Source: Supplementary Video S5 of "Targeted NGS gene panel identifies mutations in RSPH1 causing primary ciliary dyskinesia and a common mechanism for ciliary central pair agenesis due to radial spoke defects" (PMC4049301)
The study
The authors sequence a panel of candidate genes in people with primary ciliary dyskinesia, an inherited disease of motile cilia, and examine the structure, protein content and beating of cilia on respiratory cells taken from the nose of affected people and controls.

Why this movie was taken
The supplement lists it as cilia of an unaffected control, seen from the side, for comparison with side-view and top-view movies of two patients. The main text cites it together with the patients' side-view movies; the identification rests on the file number and the supplement list. By the general methods, respiratory cells were collected by brush or rhinoprobe from the inferior turbinate and viewed at once at 37°C by high-speed video light microscopy. Single greyscale panel, no fluorescent marker described. 61 frames; frame rate, playback speed and scale are not given.

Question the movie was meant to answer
How do the cilia of an unaffected person move when viewed from the side, in beat pattern, amplitude and coordination?

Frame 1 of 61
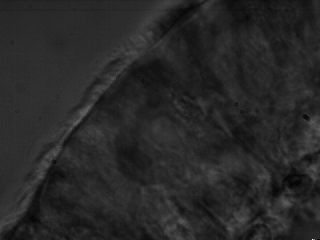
This is a strip of nasal respiratory epithelium seen from the side, its ciliated cells packed together with their apical membranes forming one continuous edge and their cilia projecting into the surrounding fluid. From other work, each such cell carries a couple of hundred motile cilia, each built on a 9+2 axoneme. Dynein arms along the outer doublets use ATP to slide neighbouring doublets, while nexin links, radial spokes and the central pair turn that sliding into bending. A healthy cilium makes a stiff, extended effective stroke, then a curled recovery stroke closer to the cell, and neighbours coupled through the fluid beat slightly out of step, as metachronal waves that move mucus. This control should show how far, in what shape and how well coordinated unaffected cilia swing, the reference for patients' cilia.

Here the cilia form a nearly continuous fringe, with no obvious bald stretch. They stand taller, as separate fine shafts, along the upper part of the edge, lie low against the membrane midway, and lean in oblique tufts farther down. Those differing postures probably reflect different phases of the beat, though cilium length, cell tilt or focus could also contribute. One still cannot establish motion, stroke direction or frequency.

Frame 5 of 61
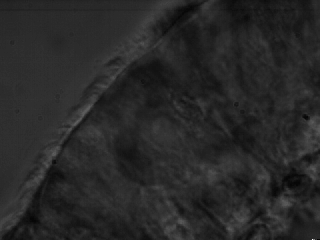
The cilia are moving under their own power: their postures change along the fringe while the apical membrane and cell bodies beneath stay in place, so tissue drift cannot explain it. Midway along the edge, where cilia lay nearly flat, a small tuft now stands away from the membrane, first clear two frames into the interval and held since. This supports reading the low posture there as a phase of the beat rather than short cilia. Just above the dark granule on the membrane, a smooth arch of bundled cilia breaks into separate short shafts by small steps. In the tall, leaning cilia between the upper end and the midway patch, tips start to drift toward the upper end.

Underneath, dynein-driven doublet sliding is probably bending these groups in different parts of their cycle. Neighbouring patches in different postures fit a phase lag between them. The change is gradual from frame to frame and no patch has clearly completed a cycle, so effective stroke direction and full amplitude remain open.

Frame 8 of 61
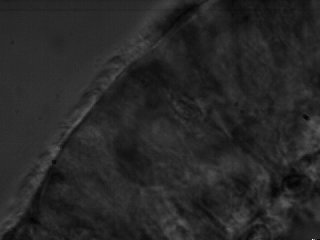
Tall cilia between the upper end and the midway patch are now sweeping steadily toward the upper end, their curved shafts steepening and separating as their tips travel. Lower down, the arch just above the dark granule finishes breaking up, and short, separate shafts show over the membrane there. Below the granule, cilia draw together into a compact, darker streak, clearest in the middle of the interval. The midway tuft stays raised with little further change, and the apical membrane holds still throughout.

Cilia that were bundled in a common bend are probably fanning apart as neighbours reach slightly different points in the stroke, each set by its own dynein activity and by drag from adjacent cilia. Cilia tilting through the focal plane could also reveal shafts this way. The sweep of the taller group is the first consistent direction of travel seen here, but no patch has yet completed a swing and return, so stroke direction and amplitude remain open.

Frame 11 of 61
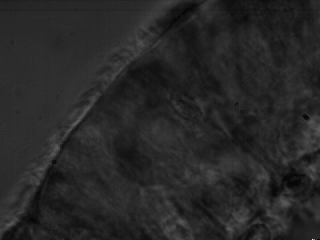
The midway tuft that had stayed raised is now leaving that posture: its shafts become less distinct and sink into the low fringe by the end. The midway patch has thus risen and subsided, the first there-and-back change seen here, though its shafts could partly have left the focal plane. Beside and below the dark granule, the streaked cilia open into separate, steeper shafts over the last two frames, and their tips move toward the lower end. Between the upper end and the midway patch, the tall cilia move the opposite way, still sweeping toward the upper end. Near the upper end itself, another group resolves into more upright shafts.

Opposite travel in two reaches of one strip shows that the cilia hold several phases at once. Within each cilium, the dyneins active on one side of the axoneme set the direction of bending, so the two groups are probably being driven by opposite sides. The order in which the patches changed does not yet give a direction of wave travel, and which swing is the effective stroke is unresolved.

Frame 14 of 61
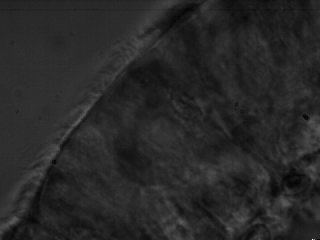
Cilia along the lower half of the strip are swinging into a shared, extended lean toward its lower end. The short shafts beside and just above the dark granule lengthen into oblique, nearly straight streaks. Midway, the fringe stays low but its cilia now slant the same way, so the two patches look more continuous.

Between the upper end and the midway patch, cilia are still travelling the other way: fine, closely spaced shafts sweep toward the upper end. Near the upper end, the upright shafts lay over into a low, dark bundle while finer shafts stand up just below them.

In the granule patch, dynein-driven sliding has probably bent neighbouring cilia into a similar phase, near one limit of the swing. The upper reach is then approaching the opposite limit. A lean by itself does not mark the end of an effective stroke, because cilia low in recovery also lean. Comparing how high the same cilia reach during each swing would be needed to tell the strokes apart.

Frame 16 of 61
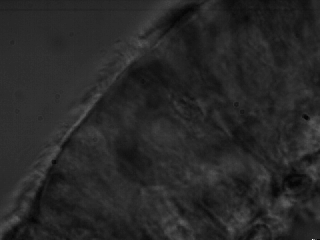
Cilia above the midway patch are separating into distinct shafts as they near the end of their sweep toward the upper end, while those beside the dark granule keep their shared lean. The upper change is clearest in the last frame: the soft fringe breaks into fine shafts with uneven tips, still moving the same way, and dark oblique shafts reach down to the edge of the low midway patch. At the far upper end, cilia lie in a long, low bundle that has become more sharply defined and has nearly stopped moving.

Neighbours in the sweeping group probably reach the limit of the same dynein-driven bend at slightly different moments, which would spread their tips apart. Sharper focus could contribute. Near the granule, the tips have stopped travelling toward the lower end and begin to drift back, so that patch is probably turning. No return swing is clear in either group yet, so the effective-stroke direction is still untested.

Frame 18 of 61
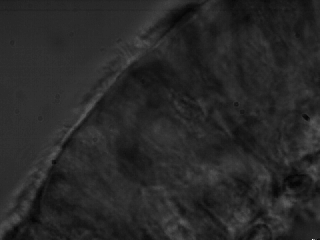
Cilia between the upper end and the midway patch have come to the end of their sweep toward the upper end. Their tips slow almost to a halt, and the fringe thins against the membrane as oblique shafts shorten and fade, so this is probably the turning point of the beat. A few short, dark shafts become clearer at the midway patch. Higher up, beside the long, low bundle, a fan of fine shafts stands upright and separate.

At the turn, the dyneins on one side of each axoneme are probably giving way to those on the other. The upright fan is a neighbouring group kept out of step by that cycle and by fluid coupling, although shafts tilting into focus could sharpen it. Beside the granule, the cilia still lean toward the lower end, but their layer is drifting toward the upper end and its shafts are less distinct, which suggests that their lean is being undone. Which of the two swings is effective is not yet clear, because the upper group has not returned.

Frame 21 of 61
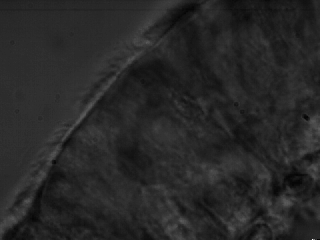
Cilia between the upper end and the midway patch are starting back toward the lower end, lying closer to the membrane than during their outward sweep. The upright shafts near the upper end lay over within the first step, while dark, low shafts gather just below them. At the midway patch, the few short shafts become a row of separate, curved shafts extending down toward the dark granule, faint at first and clear by the end. A tuft stood in this place early in the movie, but the present row is longer and differently bent, so it is probably another phase of the beat rather than a completed cycle.

In the upper group, dynein activity has probably switched sides, reversing the bend. A low return after a tall sweep is what recovery following an effective stroke would look like, but the return has only begun. Beside and below the granule, the smooth layer breaks into coarser, darker tufts whose tips drift toward the upper end, so the long-held lean is loosening.

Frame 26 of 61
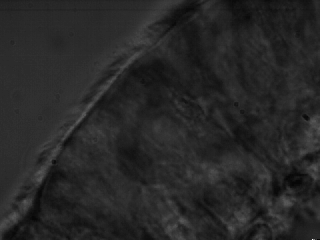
Cilia between the upper end and the midway patch are now sweeping back toward the lower end, low over the membrane. Their fine shafts draw together into longer, oblique streaks that slide steadily in that direction. On the outward sweep toward the upper end, the same reach stood taller, with steeper shafts. From other work, the tip of a tracheal cilium runs higher in the effective stroke than in recovery [PMC6197291]. The effective stroke therefore probably points toward the upper end, and this low return is recovery; out-of-plane tilt could also lower the fringe.

At the midway patch, the curved shafts soften but the fringe stays about as high, so it has not clearly fallen. Beside and just above the dark granule, cilia gather into darker, coarser tufts, while another dark tuft holds its place below, clearest in the last two frames. Dynein-driven bending is probably bringing these neighbours into a similar phase, although overlap of cilia at different depths could also produce the coarse tufts.

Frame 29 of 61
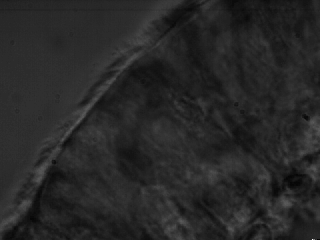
Cilia between the upper end and the midway patch continue their low return toward the lower end, moving at about their fastest for this swing before slowing in the last frame. Their oblique streaks gather into a darker, smoothly arched bundle along the membrane, while cilia just higher up separate into fine, more upright shafts. The bundling suggests that many neighbours are in nearly the same phase of recovery.

Beside the dark granule, the posture is unlike the pale, extended lean seen about 15 frames ago: coarse, dark tufts lie above and below it, drawing out by small steps, with their tips drifting toward the upper end just above the granule. The clumps below persist for two steps, then loosen in the last frame. This patch is therefore probably near the opposite part of its beat, and a cycle must be longer than 15 frames. The midway patch stays low, with short oblique shafts. Dynein switching staggered along the strip would keep these groups out of step; focus may sharpen the contrast.

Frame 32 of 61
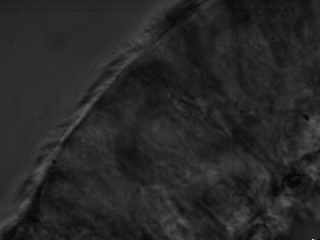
Cilia between the upper end and the midway patch are reaching the end of their low return. Tip travel toward the lower end fades almost to nothing, and the arched bundle loosens into separate oblique shafts that still lean that way. The return has taken about 12 to 15 frames so far, similar to the tall outward sweep before it.

Below, just above the dark granule, cilia move the other way: the dark tuft shifts toward the upper end by clear steps, as does the one below it more slowly. At the midway patch, a short, dark, oblique shaft emerges from the low fringe, faint at first and distinct over the last two frames, with paler shafts between it and the granule. These cilia probably come into a new bend as the moving tuft approaches.

The travel of the tufts toward the upper end fits a metachronal crest passing up the lower half of the strip, each group reaching the same dynein-driven bend slightly after its lower neighbour. The cilia's own swing in that direction could contribute.

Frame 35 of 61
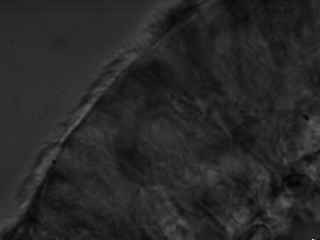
Cilia between the upper end and the midway patch pause at the lower limit of their swing. Their leaning shafts change little, but they lift slightly from the membrane, as expected if dynein activity is about to switch and carry them outward again.

Just above the dark granule, cilia merge into a smooth arch, and the dark crest there keeps shifting toward the upper end. Its lower companion moves the same way beyond the granule. Below the granule, the dark streaks thin into a paler, finer layer, mostly by the last frame. This again fits a crest travelling up the lower half of the strip, with bundled neighbours in a common phase.

At the midway patch, the dark shaft changes from an oblique line to a short, stubby mark. That mark lies over a faint ring fixed in the image, so the shaft's apparent shortening should not be read as one cilium curling back. Pale, curved shafts stay visible between it and the granule.

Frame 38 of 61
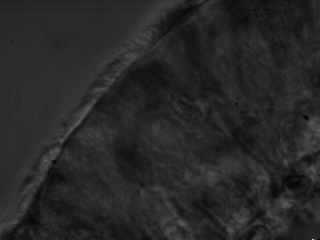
Cilia between the upper end and the midway patch are turning and start to move toward the upper end again, so a second outward sweep begins about where the movie opened. Their shafts separate and rise slightly, faster by the last frame. The postures resemble those of the first frames, about 35 frames ago, which suggests that a full beat takes about that long.

Around the dark granule the same interval fits. The smooth arch just above it does not break up but becomes a clearer dome, as at the start of the movie, and a dark streak sits just below, strongest in the last frames. Midway, the stubby mark over the fixed ring barely moves while paler cilia around it soften.

Return of several patches to their opening postures together is better evidence for a repeating dynein-driven cycle than the recurrence of any one tuft. The upper reach has now gone out tall and come back low, which favours an effective stroke toward the upper end.

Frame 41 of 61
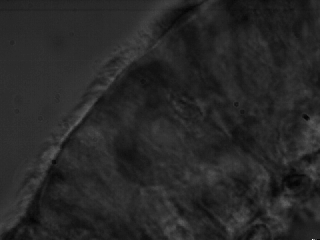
Cilia between the upper end and the midway patch are in their second outward sweep, moving clearly toward the upper end. Their shafts steepen and stand taller as they go, as in the first sweep about 35 frames ago. This is probably the effective stroke, with dynein activity moving many neighbours together.

Around the dark granule, cilia also shift toward the upper end. The dome just above it loses its outline, and short, separate shafts appear at its upper side, toward the midway patch. Below the granule, the coarse tufts draw out into paler, oblique streaks over the first two steps, then break into a finer layer with separate tips. The smooth arch broke up in much the same way in the opening frames, so the order of postures, and not just the timing, appears to repeat.

At the midway patch the stubby dark shaft fades, leaving a ragged, low fringe around the faint fixed ring. Neighbours that shared a bend are probably being carried apart by small differences in phase.

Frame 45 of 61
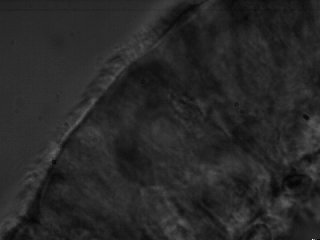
Cilia between the upper end and the midway patch are in mid-sweep toward the upper end, tall and steeply set. Leaning cilia there gather into coarser oblique shafts whose tips travel steadily the same way, while shafts nearer the upper end become finer and more upright.

Beside the dark granule, the broken arch opens into short, separate, curved shafts, and by the last frame these stand more steeply than at any time in the preceding 15 frames. The patch last looked like this about 33 frames ago, just before its extended lean, and its appearance 16 frames ago was nearly the opposite. That is another sign that one beat spans about 33 to 37 frames. Below the granule the fine layer separates into short, stacked tufts.

The midway fringe stays low, with a few short shafts showing faintly beside the fixed ring. The contrast between patches suits staggered dynein switching along the strip, though overlap in depth could deepen the bundles.

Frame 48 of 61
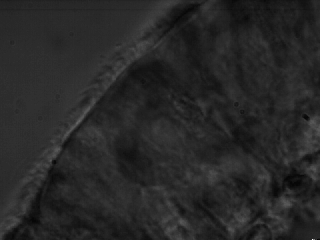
Cilia between the upper end and the midway patch carry on their tall sweep toward the upper end. Their dark bundles loosen into separate, gently curved shafts, much as they did before the first turn. Near the upper end, fine shafts separate as well.

Beside the dark granule, the short, separate shafts begin to lengthen and slant toward the lower end, and the stacked tufts below it soften within the first step into a finer, more even layer. These cilia probably approach the extended lean that they held about 33 frames ago, though their layer as a whole drifts slightly toward the upper end.

At the midway patch, faint short shafts show around the fixed ring, but the fringe does not grow taller, so this is not a clear new rise. Cilia here may beat obliquely to the view or out of focus. Dynein-driven bending is thus readable in the patches on either side, while the midway patch gives little firm evidence about its own cycle.

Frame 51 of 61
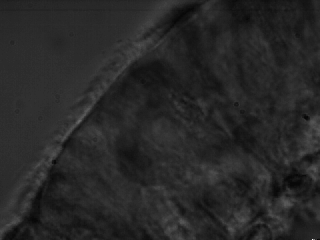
Cilia in the upper reach make the fastest part of their sweep toward the upper end, while those nearer the midway patch have nearly stopped. This puts the lower part of that reach close to its turning point. The speed late in a tall sweep suits an effective stroke, although shafts merging in depth could exaggerate it. Their dark, curved outlines soften into a finer, more even fringe as they go.

Just above and beside the dark granule, uneven tips merge by small steps into longer, paler streaks slanting toward the lower end. This resembles the extended lean and the smooth layer of about 32 frames ago, not the dark arch of 16 frames ago, so dynein-driven bending is probably bringing these neighbours to the same limit of their swing a second time. Midway cilia make only a weak change: their short shafts soften in the middle of the interval, then reappear faintly around the fixed ring without standing taller.

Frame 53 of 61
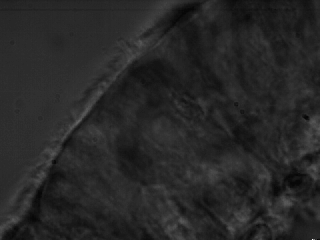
Cilia between the upper end and the midway patch complete their second sweep toward the upper end and come to a stop, about 35 frames after the first such turn. As they stop, the leaning cilia lie closer to the membrane as darker oblique streaks, just as before. Cilia near the upper end stand up into a fan of fine, separate shafts, faint after the first step and upright by the second. The same fan appeared at the first turn, also about 35 frames ago, so the upper end keeps the same interval as the rest of the strip.

Beside the dark granule, the pale streaks keep slanting toward the lower end, while short tufts roughen the fringe just above it. The midway fringe thins rather than rising.

Two turns of the upper reach at the same spacing make a repeating dynein-driven beat the likeliest reading. The groups remain in different postures, as expected when neighbours switch at staggered moments.

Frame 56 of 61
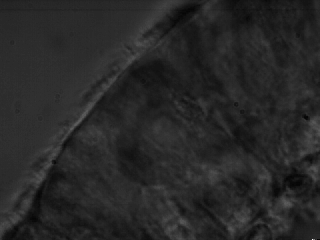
Cilia between the upper end and the midway patch have reversed and are returning toward the lower end, gathered into a longer, darker band close to the membrane. This repeats the low return seen about 35 frames ago. After two tall sweeps toward the upper end and two low returns, recovery toward the lower end is the likeliest reading, although tilt out of the image plane could also lower the band.

Near the upper end, the fan of upright shafts narrows to one short, dark, upright tuft. Beside the dark granule, short tufts lengthen by small steps into oblique streaks reaching past it, with a darker tuft forming just outside it. A tuft also formed here about 33 frames ago at the same point of the sequence.

The midway fringe stays low; those cilia may be beating out of focus. Dynein activity in the upper group has probably just switched sides, while the granule patch is at another point of its own cycle.

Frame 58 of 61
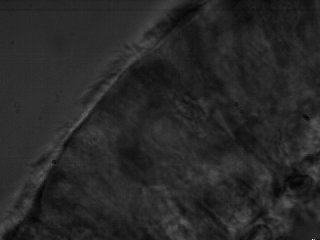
Cilia above the midway patch continue their low return toward the lower end. Their lumpy band resolves over both steps into long, oblique shafts leaning the same way, and just above them fine separate shafts with uneven tips appear, clearest in the last frame. Neighbours probably drift out of a common bend as dynein activity in each cilium switches at a slightly different moment, though sharper focus could also separate the shafts.

Beside the dark granule, cilia leave the loose streaks for a bundled posture: tufts draw together into a smoother layer, and the darker tuft outside the granule narrows into a pointed streak that shifts toward the upper end. The earlier dark tuft here made the same move about 33 frames ago.

The midway fringe between the two groups remains low. The reaches on either side move in opposite directions, toward the lower end above and toward the upper end at the granule, so the strip still holds several phases at once.

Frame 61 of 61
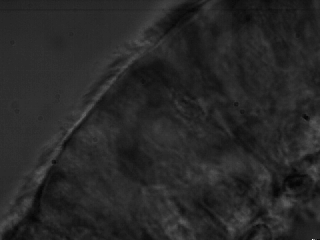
Cilia beside the dark granule fold into a common low bend over the membrane, the dark bundle that formed here about 33 to 35 frames ago. The pointed streak outside the granule withdraws mostly in the first step, its neighbours form a smoother layer, and the tufts below lengthen into oblique streaks. Tips tilting out of focus could also shorten the streak. Above the midway patch, cilia continue their low return toward the lower end, and leaning shafts spread farther down, with faint short ones around the midway patch.

Over the movie, this control shows motile cilia along the strip going through about one and two-thirds beats of roughly 33 to 38 frames. Between the upper end and the midway patch, they sweep tall toward the upper end and return low toward the lower end, so the effective stroke probably points toward the upper end. Neighbouring patches keep steady phase differences, consistent with metachronal coordination. Beat frequency and absolute amplitude cannot be given without a frame rate and scale.

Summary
Nasal ciliated cells move fluid by bending many cilia in a repeating, slightly staggered beat. From other work, ATP-driven dynein slides axonemal doublets, linkers and spokes turn sliding into bending, and fluid coupling offsets neighbouring cilia into metachronal waves. In this strip, cilia change posture throughout while the apical membrane and cell bodies stay still, so the cilia are actively motile. Most patches return to the same posture after about 33 to 38 frames, so the movie holds about one and two-thirds beats. Between the upper end and the midway patch, cilia sweep toward the upper end until about frame 17, return toward the lower end until about 34, sweep out again until about 52 and then start back. They stand taller and steeper on the way toward the upper end and lie lower on the return. Cilia beside the dark granule repeat the same sequence of arch, separate shafts, pale lean and dark tufts, about 33 to 35 frames apart. The midway patch stays low and its cycle is unclear. With no frame rate, these intervals cannot become a measured beat frequency.

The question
Largely, in relative terms. Unaffected cilia are motile along nearly the whole visible edge and repeat ordered postures at a shared interval (opening frames against 35–39, 14 against 46, 26 against 60). The beat is two-sided and asymmetric: a tall outward sweep (2–17, 35–52) and a low return (18–34, 53–61), each taking about half the beat. From other work, the tip of a tracheal cilium runs higher in its effective stroke [PMC6197291], so the effective stroke probably points toward the upper end. Tip streaks travel roughly as far as the fringe is tall, a wide swing, though no single cilium can be followed and there is no scale. Neighbouring patches keep different phases while sharing the interval, which supports coordinated, probably metachronal beating. In the side view of patient PCD-282, the cilia also move, but stand nearly upright and visibly travel much less. The UCL-166 side view repeats its postures every 4 frames or so; unknown frame rates rule out comparing frequencies.

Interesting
First, the beat is finely sampled here, so the recording was probably fast. Healthy children's nasal cilia averaged 10.1 Hz in one study [PMC7545929]; at that rate, 33 to 38 frames per beat would imply roughly 330 to 380 frames per second. Confidence is low without metadata; the original camera settings would settle it.

Second, in the lower half of the strip, dark crests shift toward the upper end (frames 23–41), and matching postures tend to appear later farther up. If the effective stroke also points that way, wave and stroke run together. Airway waves are commonly described as running against the stroke, yet waves followed the direction of mucus transport in six animal species [PMC8827335]. The upper reach beats nearly in step and gives no clear wave direction, and the cilia's own swing could move a crest. Confidence is low; bead tracking would test it.

Third, the midway fringe stays lower than its neighbours and shows no clear cycle. Its cilia could beat obliquely to the view, be shorter, or be less active. Tilt or focus is likeliest, with moderate confidence; focal stacks, top views and cilium-length measurements would separate these.

